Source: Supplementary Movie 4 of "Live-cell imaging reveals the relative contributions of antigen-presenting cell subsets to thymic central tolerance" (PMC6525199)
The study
The authors use two-photon microscopy of live mouse thymic slices to follow T-cell precursors (thymocytes) among antigen-presenting cells in the medulla, while reading calcium as a sign of T-cell receptor signalling.

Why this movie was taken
It is the no-OVA comparison for slices that express ovalbumin (OVA) as a model self-antigen. OT-I CD8 single-positive thymocytes, whose receptor recognises an OVA peptide, were placed on a wild-type slice without OVA. Green cells are AIRE+ medullary thymic epithelial cells (Aire-driven GFP reporter). Thymocytes carry the calcium dye Indo1 and are pseudocoloured by its emission ratio, purple low to white high (lower bar, 0 to 2). Lines are thymocyte paths, coloured by time (upper bar, blue early to red late). Single panel, maximum projection through 40 µm, one frame every 15 s for about 15 min, with a printed clock. Scale bar probably 30 µm, as in the companion movies.

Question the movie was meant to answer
How do OT-I thymocytes move among AIRE+ epithelial cells, and what is their calcium level, when OVA is absent?

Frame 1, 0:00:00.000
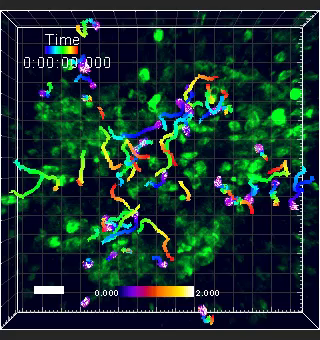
This is thymic medulla, where thymocytes are tested for self-reactivity. AIRE+ epithelial cells, marked by the Aire-driven GFP reporter, form clusters and looser networks here, ranging from bright rounded cells to dim, irregular ones. AIRE is known to make these cells express many genes otherwise restricted to other tissues; they present the resulting peptides directly or pass antigen to dendritic cells. CD8 single-positive thymocytes crawl among these presenting cells, sampling peptide-MHC. In other work, strong receptor binding releases stored calcium, opens calcium channels in the plasma membrane and slows or stops the cell, and it can lead to deletion. Here the OT-I cells lack their OVA ligand, so the movie tests how far they roam and how much they signal on ordinary self-peptides alone.

At time zero, the thymocytes are scattered between and beside AIRE+ cells, and most have a low Indo1 ratio, consistent with little receptor signalling. High-ratio pixels speckle several cells; this is probably noise in a dim ratio, though brief signalling in some cells cannot be excluded. The paths, already drawn for the whole run, show that some thymocytes will travel tens of micrometres through the epithelial network while others stay within about a cell length or two. Being close to an AIRE+ cell in this projection does not prove contact.

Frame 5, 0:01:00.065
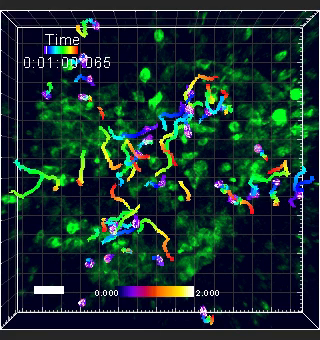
Without OVA, the OT-I cells are behaving as a mixed population of movers and lingerers. Over this minute, the thymocyte heading into the central AIRE+ network and another at the edge of the imaged area each advance roughly 12 µm (if the bar is 30 µm), while several neighbours shift by less than a cell diameter. Actin-driven crawling, probably guided by chemokines and the stromal scaffold, would explain such displacement among AIRE+ cells that hold their positions.

No thymocyte shows a clear, lasting rise in Indo1 ratio across its whole body. High-ratio speckle rearranges within cells every 15 s, which strengthens the noise reading, since a receptor-driven calcium rise would be expected to fill the small cytoplasm. One rounded cell among the AIRE+ cells barely moves, yet its ratio looks no higher than that of the moving cells. Its pause therefore need not reflect strong antigen recognition; adhesion, tight packing, weak self-peptide contact or poor cell health could also hold it.

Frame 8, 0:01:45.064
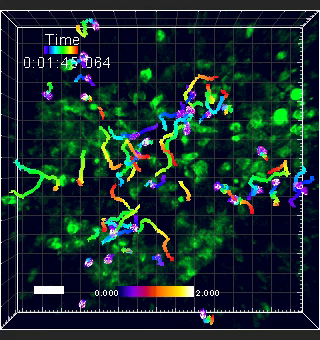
OT-I cells keep crawling at very different rates, and the fast ones show no sign of being captured by the AIRE+ cells they pass. In 45 s the thymocyte entering the central network advances about 13 µm (if the bar is 30 µm), and another near the middle covers about 10 µm. Each keeps a mostly low, speckled Indo1 ratio, as expected if contacts with self-peptide are too weak or brief to trigger a stop signal.

In the upper cluster, a second thymocyte comes to lie against a slow neighbour by 1:15 and stays close. Neither shows a clear calcium rise, so the pairing more likely reflects a shared route or a crowded niche than antigen recognition, though depth may separate them.

One slow cell in the central network looks high-ratio through successive frames, but it lies on a drawn path whose colour mixes into the cell and makes it look paler. The part clear of the path is no higher than in other thymocytes, so this lingerer gives no evidence of self-ligand signalling.

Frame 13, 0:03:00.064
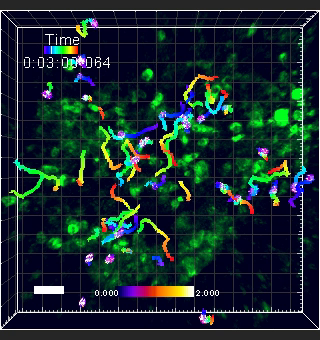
OT-I thymocytes that had come close together now separate, as expected for brief encounters without stable arrest. The thymocyte beside the slow cell in the upper cluster crawls on about 18 µm in 75 s (if the bar is 30 µm), supporting the shared-route reading. Two at the edge of the imaged area also draw apart. Others then bunch up where the first pair met; they overlap in projection, so contact is uncertain.

The cell in the central network covers about 13 µm, slower than before, without a clear Indo1 rise. Slowing alone thus gives no evidence of receptor signalling; a bend or tighter stroma could cause it. Below, another mover travels about 16 µm, and one near the lower network disappears between 2:45 and 3:00, probably by leaving the imaged depth.

High-ratio speckle increases briefly in the bunched cells at 2:45 but falls back by 3:00, within the flicker and too short for a sustained receptor response. The slow central cell stays nearly still, and its pale look still owes much to the path it lies on.

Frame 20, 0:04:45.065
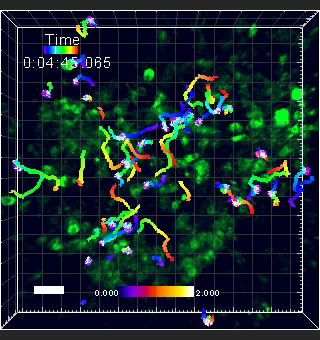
OT-I thymocytes keep switching between crawling and pausing, and the pauses resemble local motility changes more than antigen-triggered arrest. The fast thymocyte that entered the central AIRE+ network has nearly stalled, shifting only about 3 µm in 105 s (if the bar is 30 µm). Its ratio stays speckled, so a brief contact, tight stroma or a turn could hold it.

Elsewhere, a cell at the edge of the imaged area travels about 20 µm. Another becomes visible beside the upper cluster around 3:45, covers more than 12 µm and is still moving at 4:45. Thymocytes also appear in the lower network and at the opposite side while others vanish, probably crossing the imaged depth, though tracking gaps are possible.

Movers and lingerers alike look paler than before, but this is not a shared calcium rise. The drawn paths mix their time colour into the cells, and by now that colour makes a low ratio look high. Where cells lie clear of their paths, high-ratio speckle is about as sparse as at the start, so the population's Indo1 ratio holds near its opening level.

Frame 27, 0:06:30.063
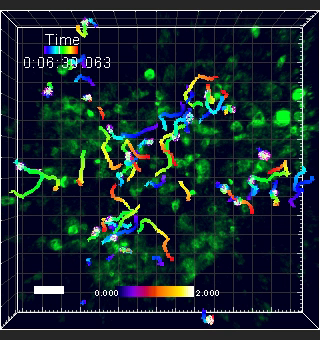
OT-I thymocytes resume crawling after pauses, so stalling without OVA can be reversible and need not mean commitment to a stable antigen-presenting contact. The stalled cell in the central AIRE+ network sets off again just after 5:00 and moves on about 15 µm by 6:30 (if the bar is 30 µm), which weakens strong antigen arrest as the cause. In the upper cluster, one thymocyte leaves its slower neighbour and travels roughly 16 µm, while another turns and covers about 19 µm. Such local exits and turns would let cells sample new presenting surfaces.

By contrast, an isolated thymocyte among AIRE+ cells nearer the edge of the imaged area shifts only a few micrometres. It looks paler than before only where its drawn path overlaps it; its uncovered rim shows no rise, so lingering again occurs without a calcium response. The pale look of other movers and lingerers is likewise mostly path colour. Several thymocytes vanish, including one beside the upper cluster, probably by leaving the imaged depth; death cannot be inferred.

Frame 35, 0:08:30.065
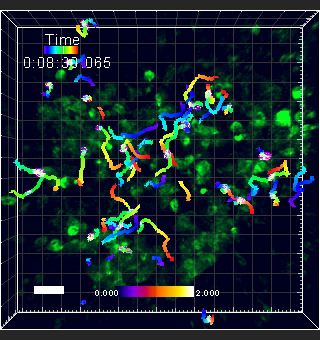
OT-I thymocytes keep roaming among AIRE+ cells, and close passage does not reliably coincide with arrest. The thymocyte that left the upper cluster rounds a bend and continues about 20 µm in two minutes (if the bar is 30 µm). One near the edge of the imaged area first lingers, then covers a similar distance, elongated around 7:30 as expected of a crawling cell. Its pale look then comes largely from the drawn path it follows, so no calcium rise can be read from it. The isolated thymocyte nearby stays put, and its uncovered rim still shows no calcium rise. The slower neighbour left in the upper cluster shifts about 9 µm, so its lingering was not fixed arrest.

The formerly stalled central cell drops out of view after 7:30, and about 45 s later a thymocyte appears some 8–10 µm away on a new path; this could be the same cell on a broken track or turnover through depth. Other thymocytes appear near the upper cluster and at the opposite side, so the sampling population keeps changing.

The Aire-driven GFP now averages little more than half its opening brightness. Bleaching or a shift in depth is likelier than AIRE+ cells losing the reporter in minutes, but dim presenting cells are now easier to miss.

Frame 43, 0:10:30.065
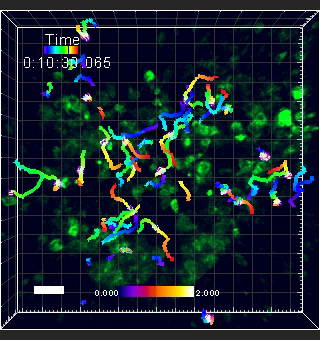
The OT-I thymocytes appear to reuse the same paths through the AIRE+ network, which suggests that tissue structure guides much of their roaming. The slower neighbour from the upper cluster now crawls about 16 µm in two minutes (if the bar is 30 µm) along nearly the route its former companion took. Adhesive stroma, gaps or chemokine could guide both. The companion itself creeps until about 9:15, then advances about 16 µm and slows again. Its pale look is mostly path colour; clear of the path its high-ratio speckle flickers without a lasting rise, so this pause too comes without a calcium response.

Across the medulla, one thymocyte travels about 20 µm and by 10:00 lies against an AIRE+ cell, so this is a candidate contact. Its high-ratio speckle fluctuates before and after arrival with no step up, so the encounter shows no sign of strong receptor signalling, though the two may lie at different depths. The isolated thymocyte remains put, while several others vanish, probably through depth.

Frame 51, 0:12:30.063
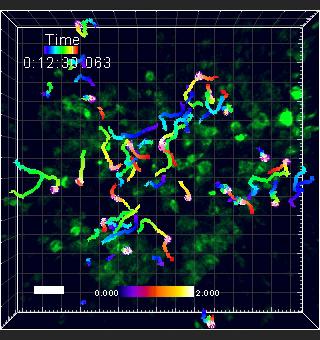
OT-I thymocytes still alternate between travel and pausing without OVA, and the candidate contact now looks loose rather than stably arrested. That thymocyte slides about 6 µm away from the AIRE+ cell in two minutes (if the bar is 30 µm), so any engagement was probably brief or weak. A second thymocyte nearby crawls about 13 µm to a small AIRE+ cell by 11:30 and then stays within a few micrometres of it to 12:30. It is a steadier candidate contact, yet its Indo1 ratio does not step up, so adhesion, weak self-peptide sampling or chance overlap in depth would each fit.

One thymocyte climbs around the upper cluster, covering nearly 30 µm at a fairly steady pace. The slower neighbour advances about 12 µm by 11:15, then nearly stalls at a bend. Both look pale mainly where the drawn paths overlie them, so neither the climb nor the stall comes with a readable calcium change. Its former companion vanishes by 11:15, probably through depth.

Thymocytes in the central and lower networks also advance roughly 18–26 µm, while the isolated cell remains put. Away from the paths, high-ratio speckle is as sparse as earlier in both groups.

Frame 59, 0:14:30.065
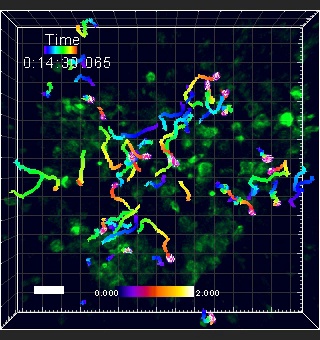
Near the end of the run, OT-I thymocytes still roam without OVA, and another pause proves reversible. The slower neighbour leaves its bend around 13:00 and covers about 20 µm by 14:30 (if the bar is 30 µm), so its stall was not lasting antigen arrest. The thymocyte rounding the upper cluster overlaps another for about a minute, then advances clear of it with no whole-cell Indo1 rise, again suggesting a passing encounter. Thymocytes in the central and lower networks and near the edge of the imaged area cover roughly 13–20 µm, while the isolated cell hardly shifts.

The first candidate contact cell disappears by 13:00. The second keeps beside its small AIRE+ cell until 14:00, about two and a half minutes in all, then also disappears; both probably left the imaged depth, so their outcomes are unknown. The second shows no sustained rise in ratio while it lingers.

Cells look less pale than before because the latest part of each path tints them differently; clear of the paths, their speckle is unchanged. Overall, self-peptide alone gives no visible link between stopping and sustained calcium signalling, though weak signalling could be missed.

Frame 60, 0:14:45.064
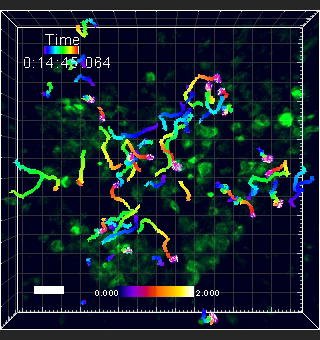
OT-I thymocytes are still crawling in this last short interval, so the absence of OVA leaves them mobile to the end of what is shown. In 15 s the former slower neighbour from the upper cluster advances about 5 µm (if the bar is 30 µm) and changes from elongated to rounder. This fits a crawling cycle in which the front extends and actomyosin then pulls up the rear, though a single step cannot establish it. Cells in the central network, in the upper cluster and at the far edge each shift roughly 3–4 µm, while the isolated far-edge cell stays put.

Movers and the stationary cell share the same mixture of low- and high-ratio pixels, with no clear whole-cell Indo1 rise. This interval adds no link between stopping and signalling. As a baseline, the movie shows that pauses occur without OVA, so in OVA-expressing slices a pause alone would be weak evidence of recognition; sustained calcium with arrest would be stronger.

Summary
CD8 thymocytes crawl through the medulla and test peptide-MHC on presenting cells. Strong recognition is known to raise calcium and stop them (PMC3660248). Without OVA, these OT-I cells mixed roaming with reversible pauses. One crossed about 38 µm toward the central AIRE+ network by 3:00 (if the bar is 30 µm), stalled until about 5:00, then moved about 15 µm by 6:30. A slower cell from the upper cluster set off between 8:30 and 10:30, stalled after 11:15 and left around 13:00. One candidate contact with an AIRE+ cell loosened by 12:30; another lasted from about 11:30 to 14:00 before that cell dropped out of view. The Indo1 ratio stayed low on average and steady: away from the drawn paths, about 15–23% of the cell area was high-ratio throughout, with no trend. Apparent rises in mid-movie came from path colour mixing into the cells. AIRE+ regions drifted by about 3–9 µm, so small thymocyte shifts should not be read as crawling. GFP brightness fell by roughly 60%, probably through bleaching or depth change, and visible thymocytes fell from about 30 to 20.

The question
Largely answered in relative terms. OT-I thymocytes without OVA roam among AIRE+ cells, the active ones often 13–20 µm in two minutes, while a minority linger. The frames at 0:00, 3:00 and 6:30 show travel and a reversible stall; those at 12:30 and 14:45 show roaming late in the run. In automatic tracking, 28% of two-minute steps exceeded 10 µm, against 5% in the companion OVA-expressing slice, where median displacement was about half (3.3 against 6.7 µm). The high-ratio share was about 18% here, 18% in the companion OVA-free slice with labelled dendritic cells, and 35% with OVA. So calcium stays near the OVA-free level. These are displayed ratios from projections, not calibrated calcium, and each condition is one movie. Contact with AIRE+ cells remains uncertain in projection.

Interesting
First, two thymocytes followed nearly the same route out of the upper cluster, the second by 10:30. Stroma or chemokine could channel sampling. The overlap is fairly clear, its cause uncertain. Three-dimensional, drift-corrected tracks with labelled stroma, with and without chemokine-receptor blockade, would test this.

Second, pauses reversed without a clear calcium rise, around 3:00–5:00 and 11:15–13:00, and one cell lingered beside an AIRE+ cell for about two and a half minutes without one. Mechanical confinement, adhesion or weak self-ligand contact could cause them. Reversal is well supported, the mechanism is not. Per-cell Indo1 traces without path overlays, with MHC-I or integrin blockade, would help separate these.

Third, one isolated thymocyte moved only about 8 µm beyond drift in 15 minutes, with no rise in ratio away from its path. It could be adherent, trapped, unhealthy or held by a presenting cell that is not AIRE+. Its persistence is fairly clear, but one cell proves little. A viability dye, dendritic-cell labelling and an ionophore check of its calcium response could distinguish these.

